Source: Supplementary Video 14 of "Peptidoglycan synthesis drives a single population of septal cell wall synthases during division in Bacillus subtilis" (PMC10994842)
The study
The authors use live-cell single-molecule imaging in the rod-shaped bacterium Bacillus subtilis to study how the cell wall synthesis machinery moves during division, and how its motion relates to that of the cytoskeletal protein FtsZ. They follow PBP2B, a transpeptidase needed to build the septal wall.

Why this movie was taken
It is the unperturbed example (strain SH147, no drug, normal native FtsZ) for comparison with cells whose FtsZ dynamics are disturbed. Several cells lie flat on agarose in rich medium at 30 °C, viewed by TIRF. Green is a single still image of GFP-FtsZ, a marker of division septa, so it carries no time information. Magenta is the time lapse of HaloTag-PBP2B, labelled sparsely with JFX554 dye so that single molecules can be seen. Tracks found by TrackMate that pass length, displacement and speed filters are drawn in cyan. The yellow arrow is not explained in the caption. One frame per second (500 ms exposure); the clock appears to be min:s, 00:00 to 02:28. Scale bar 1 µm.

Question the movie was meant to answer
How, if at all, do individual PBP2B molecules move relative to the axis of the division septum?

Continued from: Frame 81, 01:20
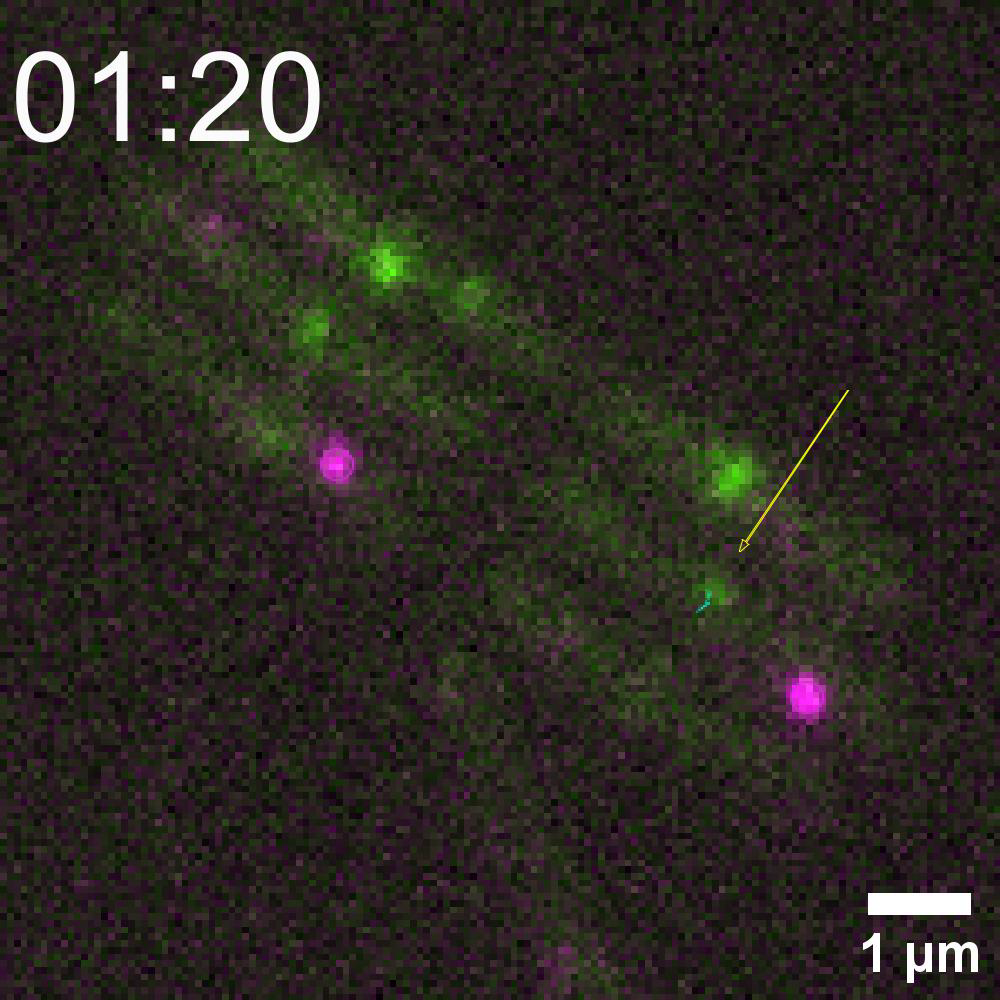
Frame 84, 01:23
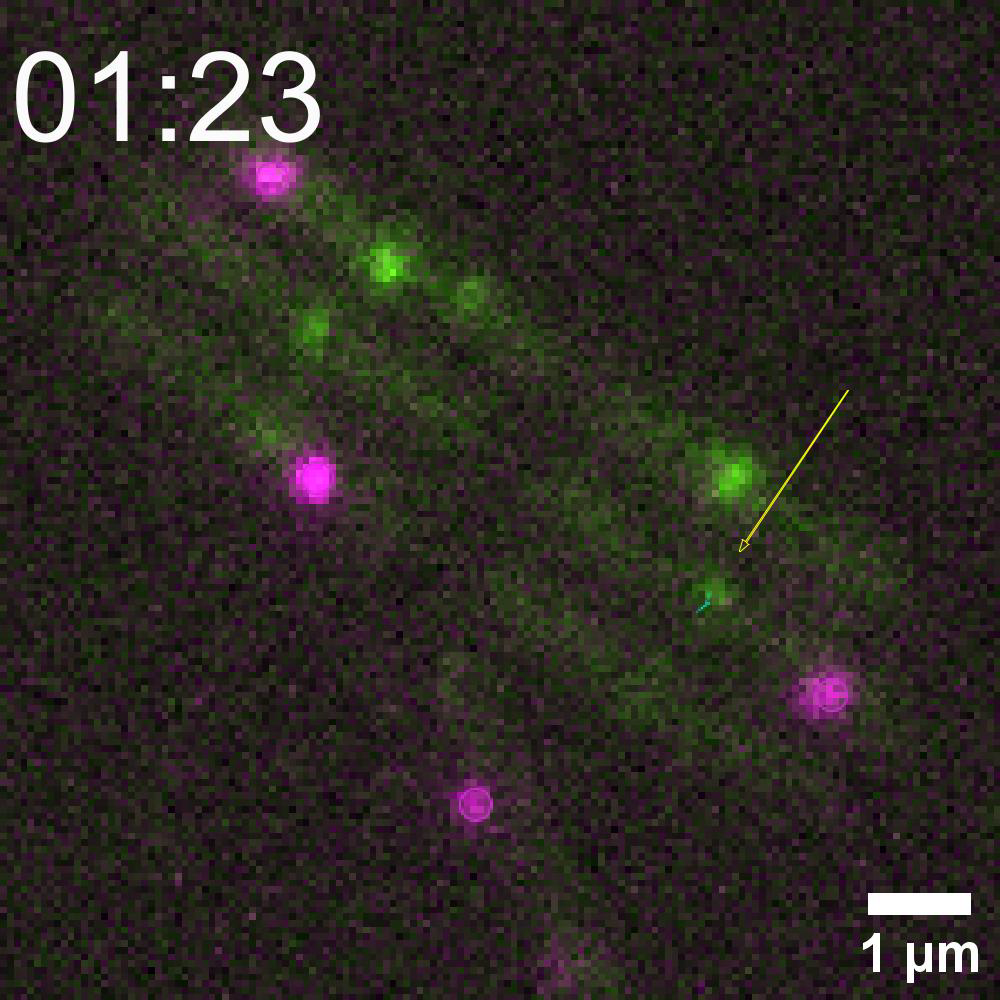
PBP2B away from the division sites keeps wandering, while the arrowed septum still gains no newly visible molecule. The spot beyond that septum, about 1.5 µm from its FtsZ focus, takes one more outward step of about 0.2 µm, then shifts a similar distance across the cell, back toward its neighbours, and barely moves by 01:23, when its image is smeared. That loss of heading strengthens the earlier reading that its two outward steps were chance in a random walk.

At the far end of the uppermost cell, some 1.4 µm from the nearest focus, PBP2B appears faintly at 01:21 and brightens by 01:22. It moves about 0.2 µm, then turns by a similar amount, again as expected for diffusion. The leftmost cell's bright PBP2B spot drifts only about 0.25 µm in 3 s, mainly across the cell, but it stays about 0.6 µm from FtsZ. It may be briefly confined; it is still roughly ten times faster than the septal run. A further spot emerges in the lowest cell at 01:23.

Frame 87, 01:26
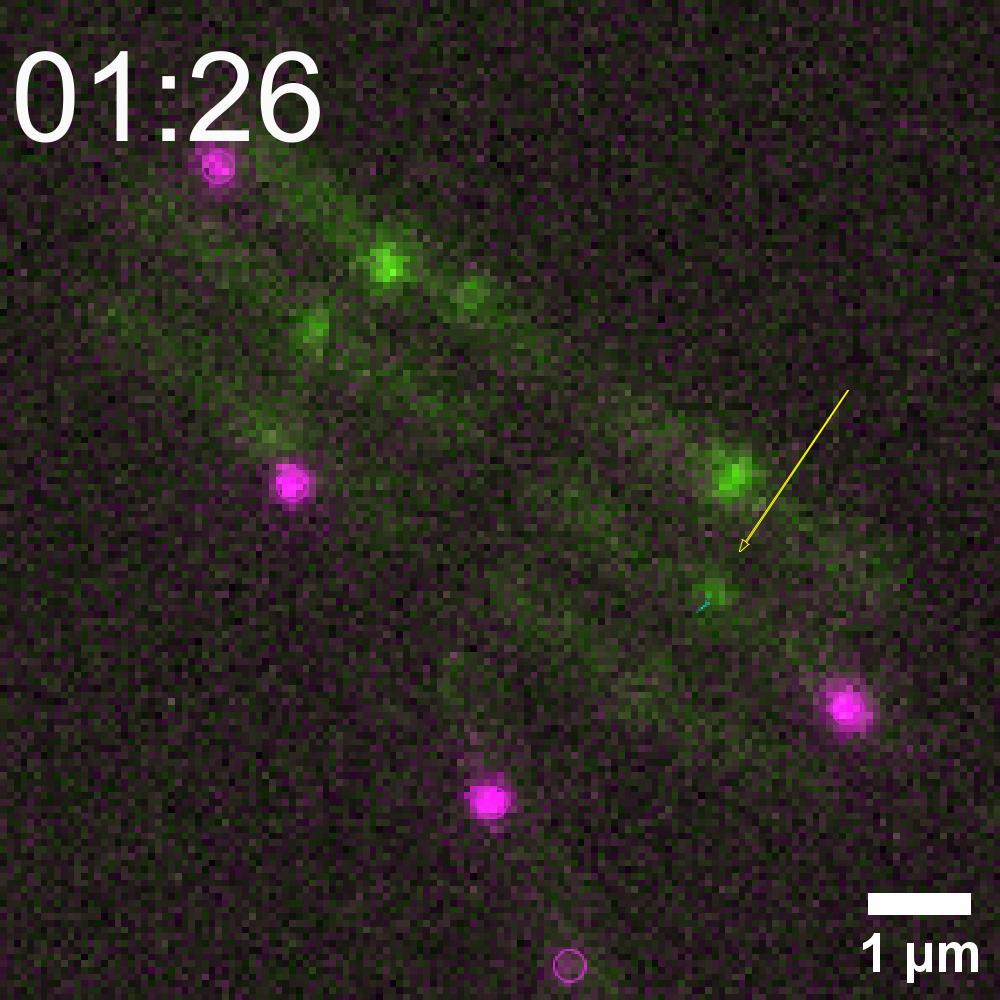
Unbound-looking PBP2B keeps exploring the membrane, while the arrowed septum still recruits no visible labelled molecule. In the uppermost cell, the bright spot at 01:23 is replaced at 01:24-01:25 by a weak detection about 0.3 µm away, then at 01:26 by a brighter spot roughly 0.5 µm from the first and mainly along the rod. One molecule moving fast enough to smear and then slowing could do this, but so could separate molecules or blinking. A second weak detection at 01:24-01:25, 0.5-0.6 µm from the first, lies across the gap between the rods, in the neighbouring cell. It is therefore a different molecule, unless it is noise, because PBP2B cannot pass between cells.

Beyond the arrowed septum, PBP2B steps about 0.2 µm across the cell, partly back, then nearly 0.3 µm outward, ending about 1.7 µm from the FtsZ focus. These changes of heading again fit diffusion.

The leftmost cell's PBP2B jumps about 0.25 µm between 01:24 and 01:25, mainly across the cell, then hardly moves. Its pauses near, but not on, the FtsZ focus keep brief confinement plausible. The lowest cell's brighter spot also stays within about 0.2 µm. Slow movement over three seconds therefore cannot by itself identify septal synthesis; location and sustained heading matter too.

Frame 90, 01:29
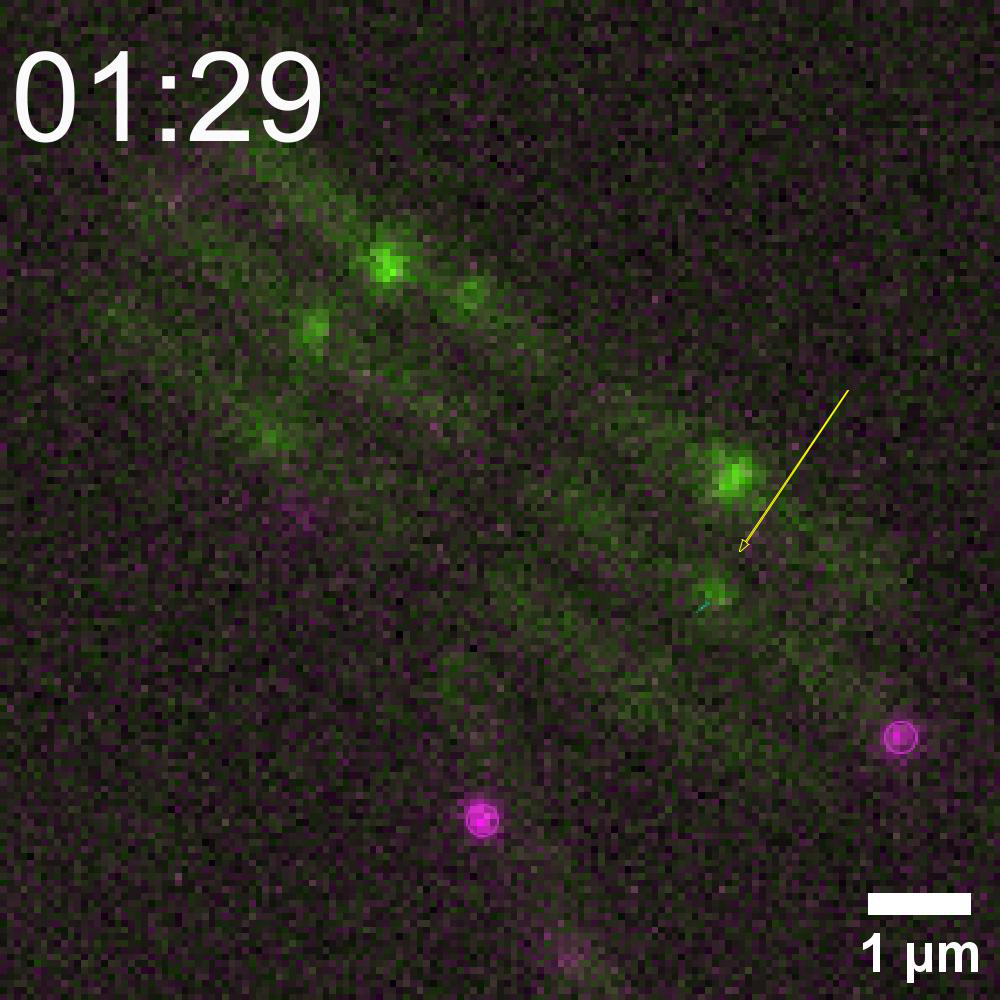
PBP2B away from the division sites alternates between brief stillness and sudden steps, while the arrowed septum still gains no visible labelled molecule. Beyond that septum, PBP2B barely shifts until 01:27, then jumps about 0.5 µm outward, mainly along the rod. Its image is stretched at 01:28, and by 01:29 it has dimmed and moved only about 0.1 µm more, now roughly 2.3 µm from the FtsZ focus. Such uneven steps fit membrane diffusion better than steady wall synthesis.

The leftmost cell's PBP2B moves about 0.2 µm, pauses, then fades to faint haze at 01:29. It may have bleached partway through the exposure or begun moving fast enough to blur. In the lowest cell, PBP2B stays within about 0.1 µm until 01:28, then steps 0.3 µm, so its apparent confinement was temporary.

The uppermost cell's spot weakens at 01:27 and is lost by 01:28, through blur, blinking or bleaching. The second weak detection at 01:27, about 0.7 µm away, again lies in the neighbouring cell, so it is not a fragment of the same molecule.

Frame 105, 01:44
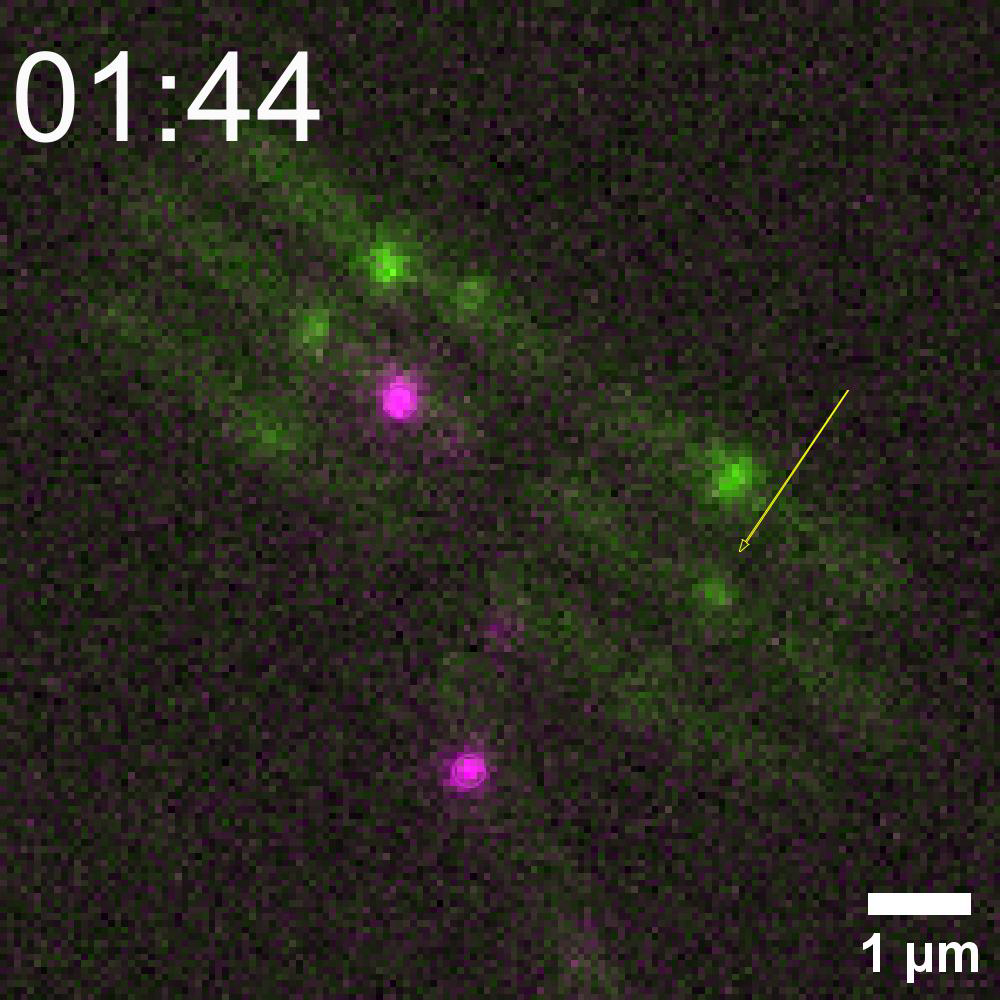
PBP2B away from the septa keeps exploring the membrane quickly, while the arrowed septum shows no new labelled molecule. In the cell between the uppermost and leftmost ones, a PBP2B image at 01:32 is smeared along the rod about 0.8 µm from the FtsZ focus. It then steps about 0.3 µm outward, 0.3 µm across the cell, 0.2 µm and 0.3 µm in successive seconds, turning back so that its net shift is small, and is lost by 01:37. If this is one molecule, it keeps moving at 0.2-0.3 µm/s, some thirty to forty times the septal run's average, without a steady heading, so diffusion again fits best. A bright spot present there again at 01:43-01:44 may be the same molecule returning or another one.

Near that cell's far end, PBP2B brightens while shifting about 0.35 µm between 01:32 and 01:34, and is gone by 01:36. In the leftmost cell, PBP2B is seen briefly at 01:37, about 0.7 µm from FtsZ, and does not settle. The lowest cell's spot dims, disappears and a bright one is present nearby at 01:43-01:44, so identity across such gaps is uncertain. None of these spots earns a track; the old septal track has simply expired.

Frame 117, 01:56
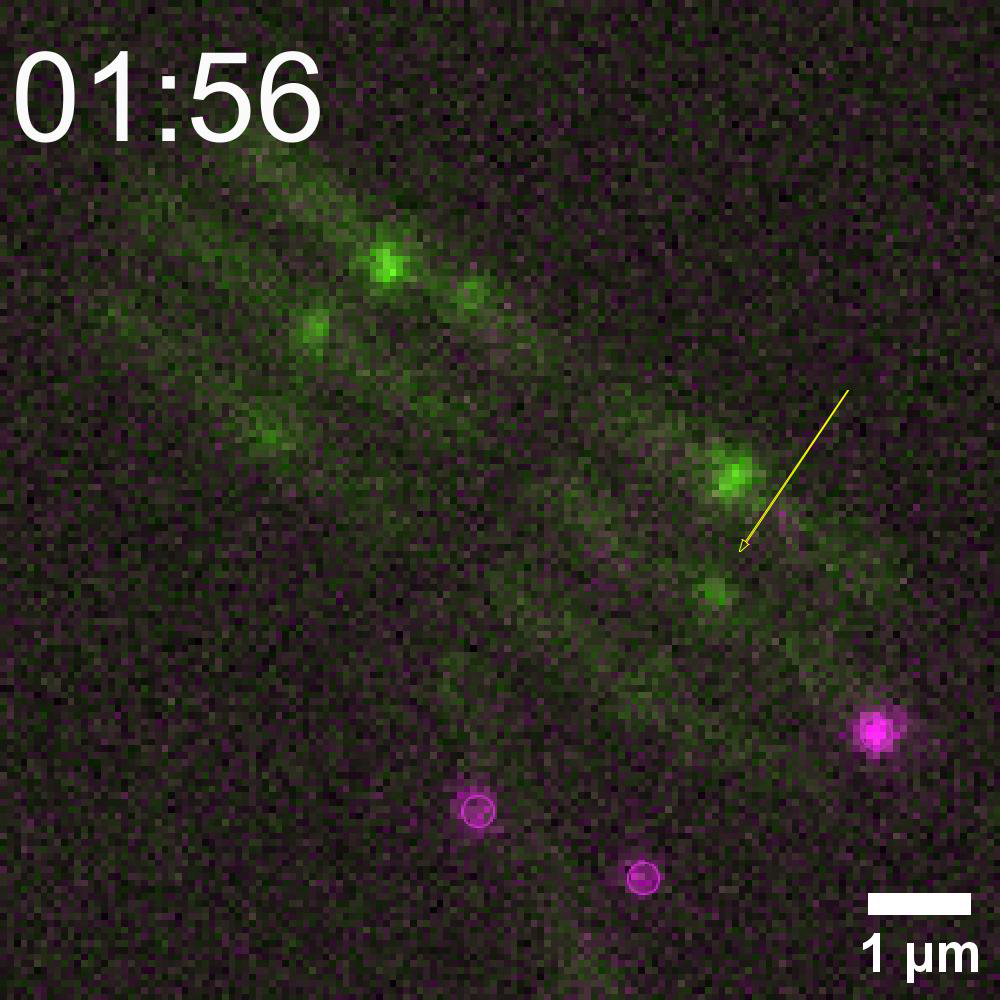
PBP2B gives a brief quiet spell and then a fresh set of detections, none at the arrowed septum, where no labelled molecule has been seen since the tracked one was lost. In the cell between the uppermost and leftmost ones, the bright molecule dims while shifting about 0.2 µm by 01:46, leaves only haze by 01:48 and is then lost. The lowest cell's spot disappears by 01:46, with a weak signal nearby at 01:48.

Almost no distinct PBP2B is seen from 01:50 to 01:54, probably because the few labelled molecules have bleached, gone dark, moved beyond the TIRF field or blurred by diffusing fast. By 01:56 three spots are present: one about 2 µm along the rod from the arrowed FtsZ focus, one in the lowest cell, and one outside any clear cell outline, possibly a loose particle. Their near-simultaneous arrival may be chance; a focus change is also possible, which the still FtsZ image could not reveal. None has a track, so their motion is unknown.

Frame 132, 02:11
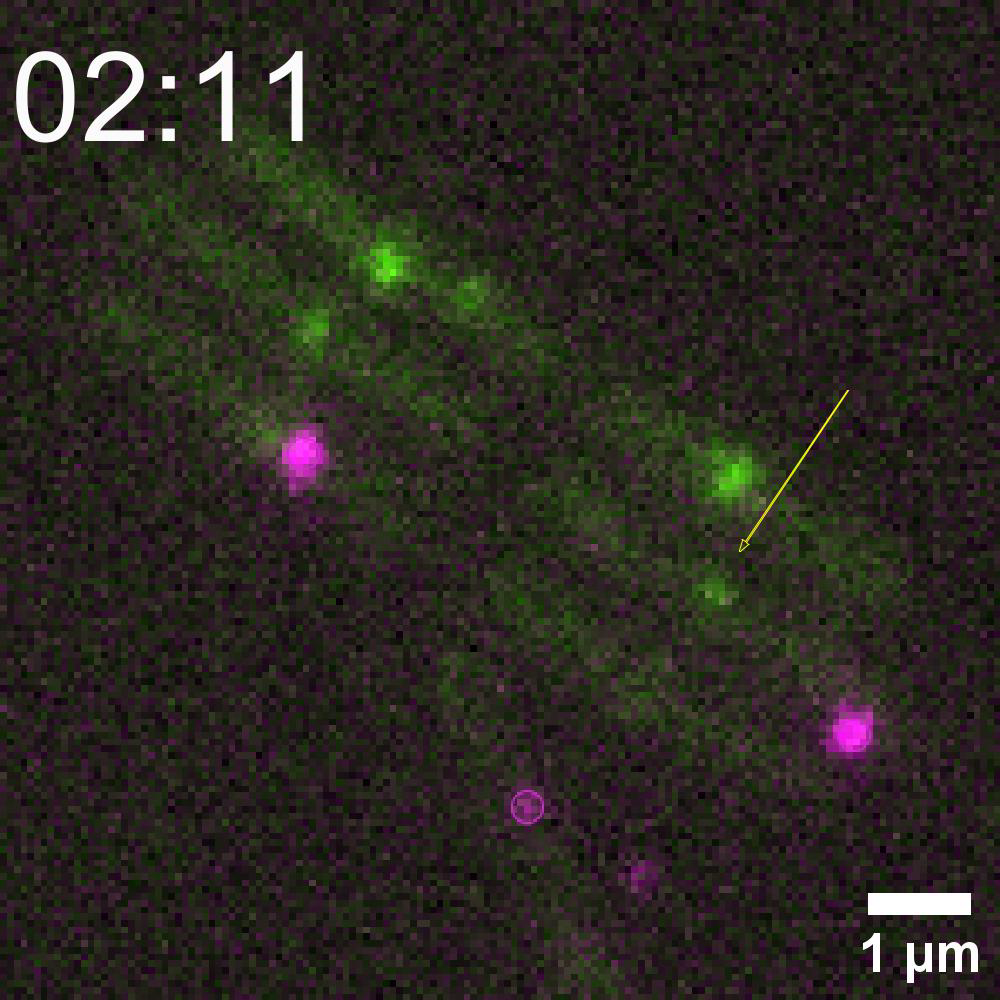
Labelled PBP2B is again plentiful, but all of it lies off the arrowed septum, so the run seen earlier has no repeat there. The closest is a weak signal at 02:06, about 0.55 µm from the FtsZ focus, mainly across the cell and perhaps in its neighbour, and it is gone by 02:08.

In the lowest cell, PBP2B is detected throughout, reversing every few seconds. If one molecule, it travels at least 2 µm in 15 s for a net shift of only 0.5 µm, which again fits membrane diffusion, probably within a limited patch. PBP2B 2 µm beyond the arrowed focus is lost by 01:58. A spot appears by 02:07-02:08 about 0.2 µm from that place; it steps 0.15-0.25 µm each second but doubles back, so by 02:11 its net shift is under 0.1 µm. A returning molecule or a new one is possible, and its staying nearby reflects reversals, not binding. In the leftmost cell, bright PBP2B present at 02:11 lies 0.35 µm from FtsZ, near the division site but not on it.

The weak spot outside the cells reappears within about 0.05 µm of its earlier place, so it is more likely a blinking, stuck dye than a loose particle.

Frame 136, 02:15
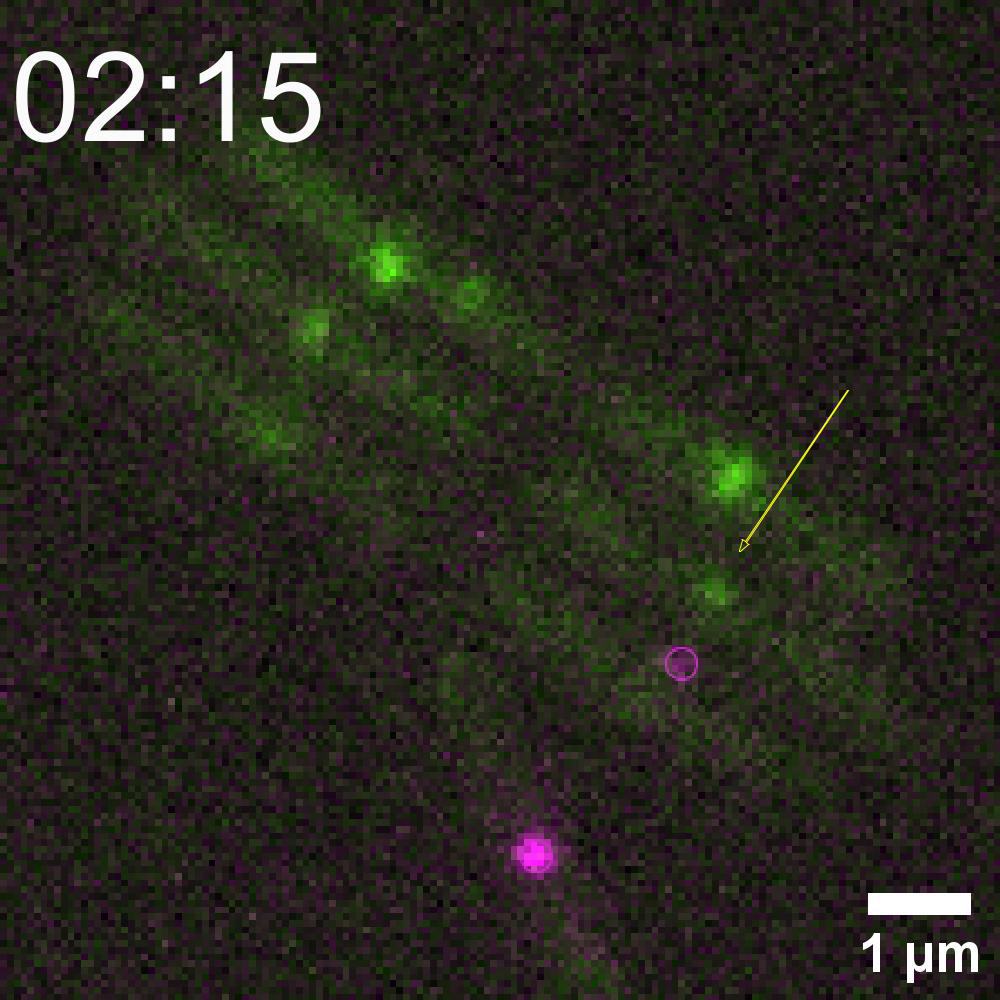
PBP2B away from the septa now shows its three usual fates (drifting, hovering or disappearing), while the arrowed septum still has no labelled molecule on it. In the lowest cell, PBP2B reverses between 02:11 and 02:13, then brightens and takes three outward steps of about 0.15, 0.25 and 0.3 µm. They run mostly along the rod, not across it, and at about 0.2 µm/s are some twenty-five times faster than the septal run. Three steps on one heading can still be chance, so diffusion remains the likelier reading.

Beyond the arrowed septum, PBP2B shifts under 0.1 µm until 02:13, then jumps about 0.35 µm as it dims, and is lost by 02:15. Its pause was therefore temporary. The leftmost cell's molecule hovers 0.3-0.55 µm from FtsZ without joining it, then fades and vanishes.

The weak spot outside the cells stays put until it vanishes, again suggesting stuck dye. A very faint new detection, about 0.75 µm across from the arrowed focus and probably in the neighbouring cell, may be noise.

